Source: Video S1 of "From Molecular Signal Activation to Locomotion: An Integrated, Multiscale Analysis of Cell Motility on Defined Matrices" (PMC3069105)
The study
The authors build a mathematical model of how a cell migrates on surfaces of different stiffness and ligand density, and compare its predictions with time-lapse films of U373-MG human glioma cells migrating randomly on fibronectin-coated polyacrylamide gels.

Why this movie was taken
It is the stiff-gel example (Young's modulus 119 kPa); a companion movie shows a cell on a soft 0.8 kPa gel. The authors used such films to time the behaviour of the cell's edges during migration, starting from a polarized cell with distinct leading and trailing edges. The imaging is 20X phase contrast, with no fluorescent marker; grey levels reflect optical differences, not a specific molecule. It is a single panel with printed labels "Front" (leading side) and "Rear" (trailing side). Frames were acquired every 2 min; the printed clock runs from 0 to 14 min over 8 frames. There is no scale bar.

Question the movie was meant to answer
How do the front and rear edges of a cell on a stiff gel behave over time, and on what time scale?

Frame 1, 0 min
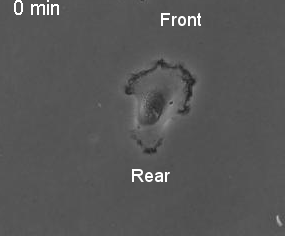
A single U373-MG glioma cell sits on a stiff, fibronectin-coated gel, already polarized. In such cells, integrins grip fibronectin and actin polymerization pushes the front membrane outward, while myosin II pulls on the actin network and loads the adhesions. Net movement requires the front to hold its new ground while the rear adhesions let go. A stiff gel barely yields to this pull, so force on the adhesions should build quickly and favour their reinforcement; the film asks how that affects the timing of advance and release at each end.

The cell has spread a broad, thin lamella toward the front, bordered by a nearly continuous, irregular dark rim. In phase contrast a dark rim means locally thicker material, so this is probably ruffling membrane, a sign of active actin assembly. The thick, granular cell body, which should house the nucleus, lies behind the lamella. The flanks beside it are smooth and slightly concave, as expected of an edge under tension between adhesion sites.

The rear is not a bare, tapered tail: it spreads into a small, thin fan with its own dark patches at the tip. The trailing end therefore probably remains attached and may have some protrusive activity, though one frame cannot show whether either edge is moving.

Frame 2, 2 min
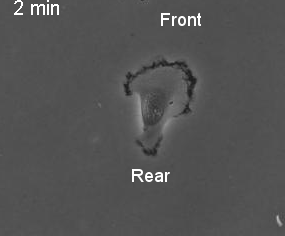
The cell is pulling itself taut between two anchored ends, with little net advance so far. At the front, actin assembly appears to be evening out the edge: the shallow bays beside the earlier central peak have filled in, giving a rounder arc, while the peak itself has barely moved. The dark rim has changed its fine shape along much of its length, which supports the reading of it as ruffling membrane that turns over within 2 min.

The clearer change is behind the lamella. One flank has drawn inward by about a twentieth of the cell's length and become straighter with a brighter halo, suggesting a thicker, steeper edge, while the other flank has hardly moved. The rear fan has lost its outermost patch on the same side, so it has narrowed mainly from there. Its tip has not retreated. Probably the weaker lateral attachments on that side gave way as myosin II-driven tension rose, while adhesions at the tip held. The cell body has tapered toward the rear, consistent with tension along the cell's axis, though phase contrast cannot show stress fibres.

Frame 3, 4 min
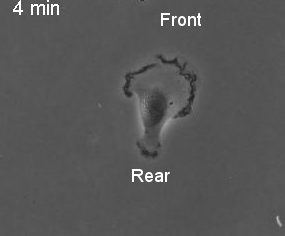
The front is now extending in patches rather than as one sheet. Near the earlier central peak, the membrane has pushed a little farther out, while the neighbouring shoulder has fallen back and left short spikes, which may be ruffle folds or retraction fibres. The dark rim has split beside the peak and thinned along much of the front. Actin-driven ruffles are therefore probably building and collapsing locally within 2 min, with gain in one sector partly offset by loss in the next. A ruffle has also thickened at the lamella's rear corner on the shoulder side, so protrusive activity is not confined to the front.

The rear is still anchored: its tip has not retreated and may have crept slightly outward. The tail behind the body has become narrower and more parallel-sided, and the fan has rounded. Continued contraction between held adhesions would draw the unattached flanks together in this way, so the flank shape is the best sign here that the cell is under tension.

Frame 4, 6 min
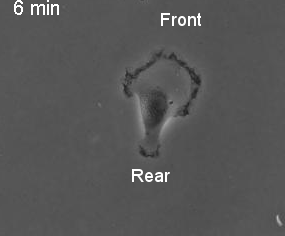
The front has made its clearest advance so far, on one half of the leading arc. The central peak has moved outward, and the shoulder that fell back at 4 min has filled in and extended, along with the edge beside it. The slope on the other side of the peak has hardly moved. Actin assembly has probably outpaced retrograde flow across the advancing half, perhaps helped by new adhesions gripping the stiff gel. The shoulder fell back in one 2-min interval and recovered in the next, which puts local protrusion-retraction cycles on a scale of minutes.

Protrusion is also becoming more front-biased: the ruffle at the lamella's rear corner has shrunk and the edge beside it has drawn inward, so its thickening at 4 min was transient.

The body has hardly moved and the rear tip remains in place, so the cell is lengthening rather than translocating. The rear fan has narrowed slightly into a cup with dark sides, consistent with lateral release around a held tip, although ruffling there could also reshape it.

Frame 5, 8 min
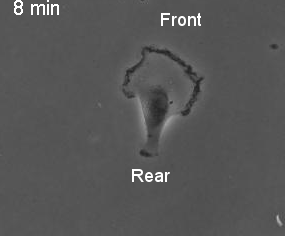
The cell is still lengthening against a held rear, but protrusion has moved to a new sector of the front. The slope on the side of the earlier central peak away from the recovered shoulder, which hardly moved up to 6 min, has pushed out into a blunt corner by about a seventh of the cell's length, the largest front step so far. The peak itself and the arc toward the shoulder have gained little. The advancing site has therefore shifted sideways within 2 min, probably because actin assembly is stronger there or adhesions now resist retrograde flow better. Beside the new corner the edge has become concave, as expected if it lags between two better-supported points. The rim has closed its gap at the peak but is double near the far shoulder, where a spike projects, suggesting ruffle folding.

At the rear, the dark sides of the cup have gone, leaving one thick patch at a corner of the tip. This may be local ruffle collapse or lateral release, but the tip has not retreated and the body has barely moved, so the main rear attachments still hold.

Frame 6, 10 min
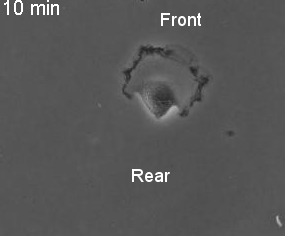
The rear attachments have failed, and the stretched tail has recoiled into the cell. After holding for at least 8 min, the rear tip has moved forward by about a third of the cell's length within a single 2-min interval, so the snap itself may have been faster still. Actomyosin tension stored in the lengthened cell probably drove this once integrin-fibronectin bonds ruptured or adhesions disassembled; the film cannot tell which. In other mesenchymal cells, too, tail retraction is abrupt and often looks like a passive result of adhesion release (PMC10881163). The tail has merged into a short, blunt-pointed body with a brighter halo, as expected if its contents piled up and thickened. The body's forward margin has moved little, so retraction mostly shortened the cell.

The front did not fall back and, in one sector, extended. Between the blunt corner formed at 8 min and the far shoulder, the dark rim has faded to a weak line near its old position, and a faint, thin sheet now reaches about a tenth of the stretched cell's length beyond it, probably a flat lamellipodium replacing ruffles. The shoulder has also pushed outward. Release may have freed membrane or lowered tension for this spreading, but their order is unresolved.

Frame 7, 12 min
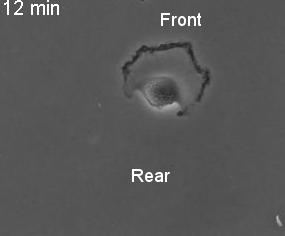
The cell body is now following the front, turning stretch into translocation. The pointed rear has rounded up and moved forward, as has the body's forward margin by a smaller amount, so the cell is both shifting and still shortening. The rear covers only about a quarter of the distance of the recoil in the same time, suggesting a fast release of stored tension followed by continued actomyosin contraction against a held front. One dark patch stays in place beside the body at the lamella's rear corner, possibly a residual attachment.

At the front, the thin sheet seen at 10 min has given way to a continuous dark rim ending in a sharp new corner farther forward. Just beside this corner, toward the far shoulder, the edge has drawn in slightly and become concave, while the notch next to the shoulder has filled. Probably the sheet gained adhesion at the corner while part of its margin folded back into ruffles. The slope on the opposite side of the front has also moved outward, so advance is not limited to the former sheet. The rear corner on that side has lost its dark rim to a faint, thin flap. Sheet can therefore become ruffle in one place while ruffle becomes sheet in another within 2 min, so the switch seems locally controlled. Both switches followed rear release, so the film cannot say whether release influenced them.

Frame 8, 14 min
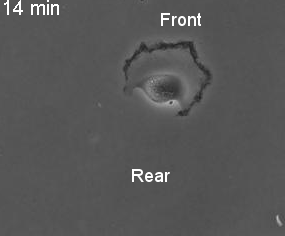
The cell is settling into a compact, front-biased fan after rear release, with its body still being drawn forward. The body's rear margin has advanced more than its forward margin, and the body has become smoother and more oval, consistent with contraction continuing well after the recoil. A small dark particle has come into view just behind the body. It lies exactly where a speck sat beside the body from 0 to 8 min, so the cell did not shed it: it is probably fixed to the gel, and the body has drawn across its position.

Protrusive activity persists while the rear shortens. The blunt corner that formed at 8 min has pushed out into a sharp point and the newer corner has gained slightly, but the edge between them has changed little. The dark patch at the rear corner has joined a continuous ruffled rim along that flank, so it now looks more like active edge than residual attachment. The opposite flap has shortened, probably through retraction.

Overall, the front advances by local, minute-scale steps of up to about a seventh of the stretched cell's length, whereas the rear holds for at least 8 min and then releases within 2 min. This one release cannot establish a repeat period.

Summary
The glioma cell moves by advancing and gripping at the front, storing tension along its length, then releasing the rear. From 0 to 8 min the front moved forward through local protrusions and retractions, probably driven by actin, with its largest step (about a seventh of the cell's length) in one sector from 6 to 8 min. The rear tip held, or crept slightly outward, so the cell lengthened by about a sixth while its tail and rear fan narrowed. Between 8 and 10 min the rear detached and the tail recoiled by about a third of the cell's length. The front did not fall back, so its adhesions were presumably the stronger set, and a thin sheet spread from it in the same interval. From 10 to 14 min the body rounded and was drawn forward more slowly, turning stretch into translocation, while the front kept reshaping and advancing. Myosin II contraction is the likely driver but was not imaged.

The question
Partly answered. The front is active throughout: sectors extend, stall or fall back within single 2-min intervals (4, 6 and 8 min), giving net advance and no front-wide retraction. The rear behaves differently, holding for at least 8 min and then releasing within 2 min (8 versus 10 min), with slower body retraction to 14 min. This contrast is clear. The movie cannot give the true recoil speed, how long the rear had been attached before 0 min, or a repeat period, because it shows one release at 2-min sampling. It also cannot show that stiffness sets these times. In the companion soft-gel film, one cell's rear held from 0 to 24 min and was released by 26 min, again within one interval. That fits a longer hold on soft gel, but both films start at an unknown point in the cycle, so many cells are needed.

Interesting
1. The rear fan narrowed to about 60% of its initial width before the tip released (0, 4, 8 min), and the soft-gel cell's rear also thinned before it let go. Progressive loss of side adhesions may concentrate load on the remaining ones. Narrowing is clear, cause uncertain. Test: image paxillin with traction force microscopy, with and without myosin inhibition.

2. The front sector between the corner formed at 8 min and the far shoulder gained most ground after release, beginning as a faint sheet at 10 min. The opposite slope gained less and the lateral flank beyond it barely moved. Release may free membrane or lower tension and help steer the cell. Confidence is low: sequence in one cell, with order unresolved, and a large front step had already occurred before release (6 to 8 min). Test: sever the tail by laser, then track membrane tension and Rac activity at higher frame rate.

3. The cell body changed from elongated along the migration axis (8 min) to an oval lying across it (14 min). Tension may have been stretching the body and nucleus. The shape change is clear; nuclear involvement is a guess. Test: label DNA and actin during release.

